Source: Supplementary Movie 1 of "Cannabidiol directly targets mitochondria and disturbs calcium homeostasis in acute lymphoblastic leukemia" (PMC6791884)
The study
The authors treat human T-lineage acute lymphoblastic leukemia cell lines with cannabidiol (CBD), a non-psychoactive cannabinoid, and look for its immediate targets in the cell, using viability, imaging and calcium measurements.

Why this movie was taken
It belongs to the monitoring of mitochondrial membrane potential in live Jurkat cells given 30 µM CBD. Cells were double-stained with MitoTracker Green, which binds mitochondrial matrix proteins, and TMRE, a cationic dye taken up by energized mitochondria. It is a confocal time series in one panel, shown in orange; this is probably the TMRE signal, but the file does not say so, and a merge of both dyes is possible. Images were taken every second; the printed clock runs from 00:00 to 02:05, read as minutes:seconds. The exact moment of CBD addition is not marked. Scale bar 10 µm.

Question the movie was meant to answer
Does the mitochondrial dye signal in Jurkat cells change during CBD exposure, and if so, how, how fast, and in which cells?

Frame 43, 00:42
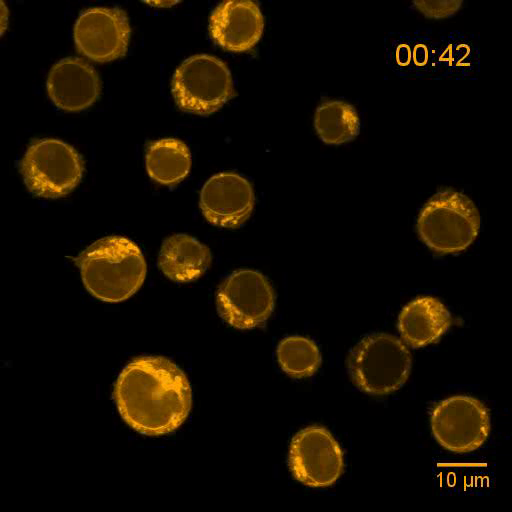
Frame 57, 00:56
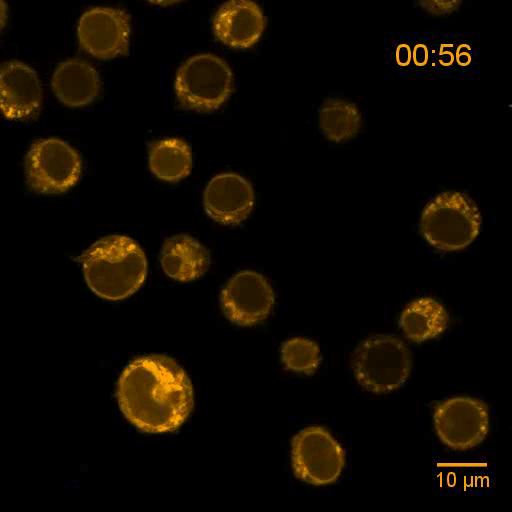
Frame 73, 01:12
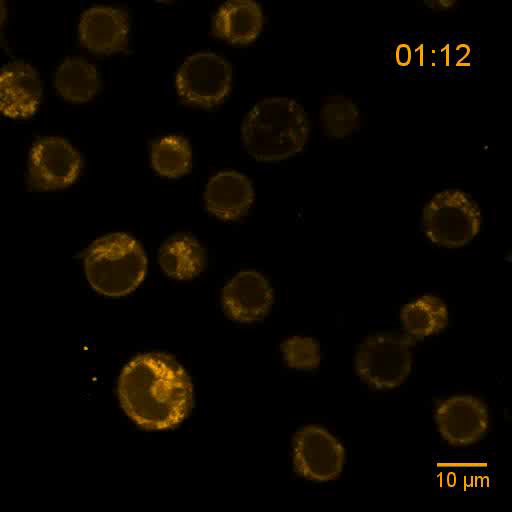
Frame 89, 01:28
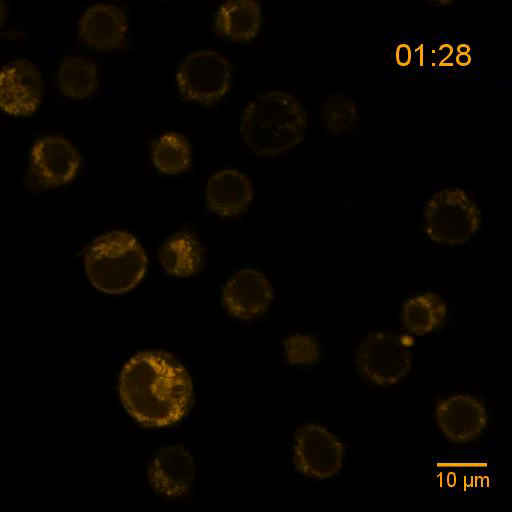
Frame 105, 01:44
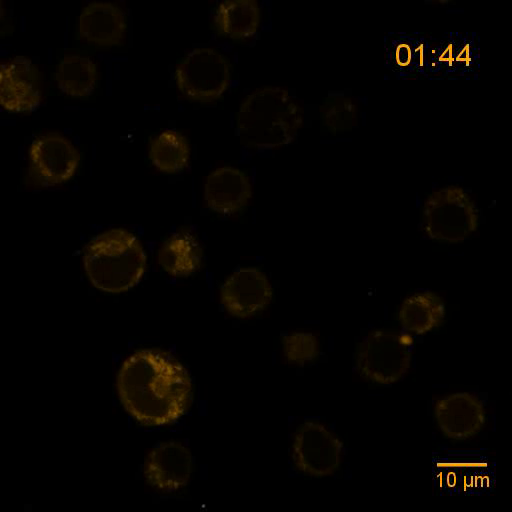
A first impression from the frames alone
Mitochondria-to-nucleus contrast survives while total dye falls many-fold. Seen: mitochondria and nuclear background dim together, there is no nuclear flash of released dye after 00:30, and the notched cell still shows bright mitochondria around a dark nucleus at 02:05. Known: for a Nernstian dye in non-quench mode, the matrix-to-cytosol ratio reports mitochondrial voltage, while plasma-membrane voltage and outside dye scale both compartments. Inference: if this is TMRE, the pattern looks more like plasma-membrane depolarization, dye efflux, dilution or bleaching than selective mitochondrial depolarization. A MitoTracker Green residue could also preserve the contrast.

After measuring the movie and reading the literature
Cell dye fades but mitochondria stay outlined
After cannabidiol, a voltage-sensitive dye faded from nucleus and mitochondria together, and in 13 to 17 of 17 cells (depending on how it is measured) the mitochondria kept most of their contrast in the later part of the movie; why the dye left is untested.

The tests that would decide this finding cannot be run here: unclipped TMRE data, plasma-membrane voltage, quench state, vehicle and FCCP movies. One partial test came out against it. Only five cells are nearly unclipped when the drug arrives, and in four of them the mitochondria-to-nucleus ratio falls by frames 61-80, by about 6 to 28%.

What is seen is still clear. Cannabidiol is said to depolarize leukemic mitochondria, on the evidence that TMRE drains from mitochondrial regions (Fig 4a). The nucleus drains too. The field is jolted at frame 30; from frame 31 to 89 the median nucleus falls 4.8-fold and mitochondria 4.2-fold. From frame 33 to 89, 13 to 15 of 17 cells keep at least 80% of their ratio, depending on the assumed black level; with other region definitions, starting at frames 45-51, it is 15 to 17 of 17. In the notched and pointed cells the compartments follow straight lines after frame 61 (R2 0.997-0.999). Nuclei show no delayed flash, only an 8% step at addition.

The apparent increase in contrast is not secure: background is clipped to zero, and a small offset flattens the curve. Two small cells appear to lose contrast, perhaps through focus. Positive intercepts point to a non-draining residue.

What it means is open. For a non-quenching dye at equilibrium, mitochondrial depolarization lowers the ratio and plasma-membrane changes scale both compartments (principle; compare PMC4942067). These cells were loaded at 200 nM and washed, so that premise is not met. Bleaching is unlikely, since signal rose under the same scanning.

One hint favours extra loss at the plasma membrane: 30 uM cannabidiol leaves about 16% of TMRE in cells against 40% for FCCP (Fig 4b), yet is weaker than FCCP on isolated mitochondria, about 12% against 4% (Fig 7c). Protocols differ. Against it, isolated mitochondria do lose TMRE, and a follow-up reports that CsA and Ru360 suppress the loss (PMC7795267). I put a mixed cause at about 45%, mainly mitochondrial at 35%, mainly plasma membrane at 12%.

The paper plots mitochondrial regions only; I found no nuclear signal or ratio in the figures and passages read. The caveat is known; its application to this movie is the only new part. The printed clock may count frames of about 5.6 s, because 126 frames spread over 700 s roughly resemble Fig 4a (inference).

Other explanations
(a) Mainly mitochondrial depolarization, as the authors say. For: isolated mitochondria lose TMRE; CsA/Ru360 sensitivity; early ratio fall in 4 of 5 readable cells; 200 nM loading may be quench mode, and released dye can leave without building up. Against: later ratio near constant, only an 8% one-frame nuclear rise. About 35%.
(b) Mainly plasma-membrane depolarization or leak. For: parallel fall; CBD beats FCCP in cells but not in isolated mitochondria. Against: as above; no plasma-membrane voltage measured. About 12%.
(c) Dilution/vehicle. For: addition disturbs the field, no vehicle movie. Against: dose dependence with 0 and 1 uM near 100% (Fig 4b). About 5%.
(d) Bleaching. Against: signal rose about 20% over 30 frames of the same scanning. About 3%.
Modifiers: green-dye bleed-through or fixed residue fits the positive intercepts of 8-22 units and may be half of the notched signal at the end. Lateral haze is not dominant: nuclear signal far from the mitochondrial mass is 0.91-1.16 (notched) and 0.75-1.02 (pointed) of that near it; axial haze is not excluded. Focus/rounding may explain c12 and c15, not the synchronous fall, since MitoTracker Green is steady in Fig 4a (another field).

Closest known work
Nearest opened: PMC4942067 (passages read): non-quench TMRM readings have been contaminated by plasma-membrane voltage, and quench-mode whole-cell or mitochondrial signal can mislead while nuclear signal can be interpreted. Same principle; beta-cells, rhodamine 123/TMRM, no CBD. PMC6791884 (source, opened): same TMRE fall, mitochondrial ROIs only. PMC7795267 (passages read): CBD lowers TMRE in Jurkat cells, suppressed by CsA and Ru360; plate-reader type signal, no compartments. PMC12845101 (searched within): CBD and VDAC-1 in Jurkat, no TMRE data found. PMC6204917 (listing only): CBD inhibits sodium currents. Left as new: the nucleus/mitochondria comparison in this CBD movie, not a principle or mechanism.

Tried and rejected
Two-dye merge: rejected. Bleaching as sole cause: rejected. Mitochondrial hyperpolarization from a rising ratio: rejected, offset-dependent. Contrast preserved from the moment of addition: not supported, 4 of 5 readable cells fall early. Universal preservation: not supported, c15 and probably c12 lose contrast. Lateral haze as the whole nuclear signal: not supported. Delayed nuclear flash: none. Millivolt conversion: not attempted (clipping, offset, binding, possible quenching). Searches for CBD depolarizing T cells or blocking Kv1.3 found nothing direct.

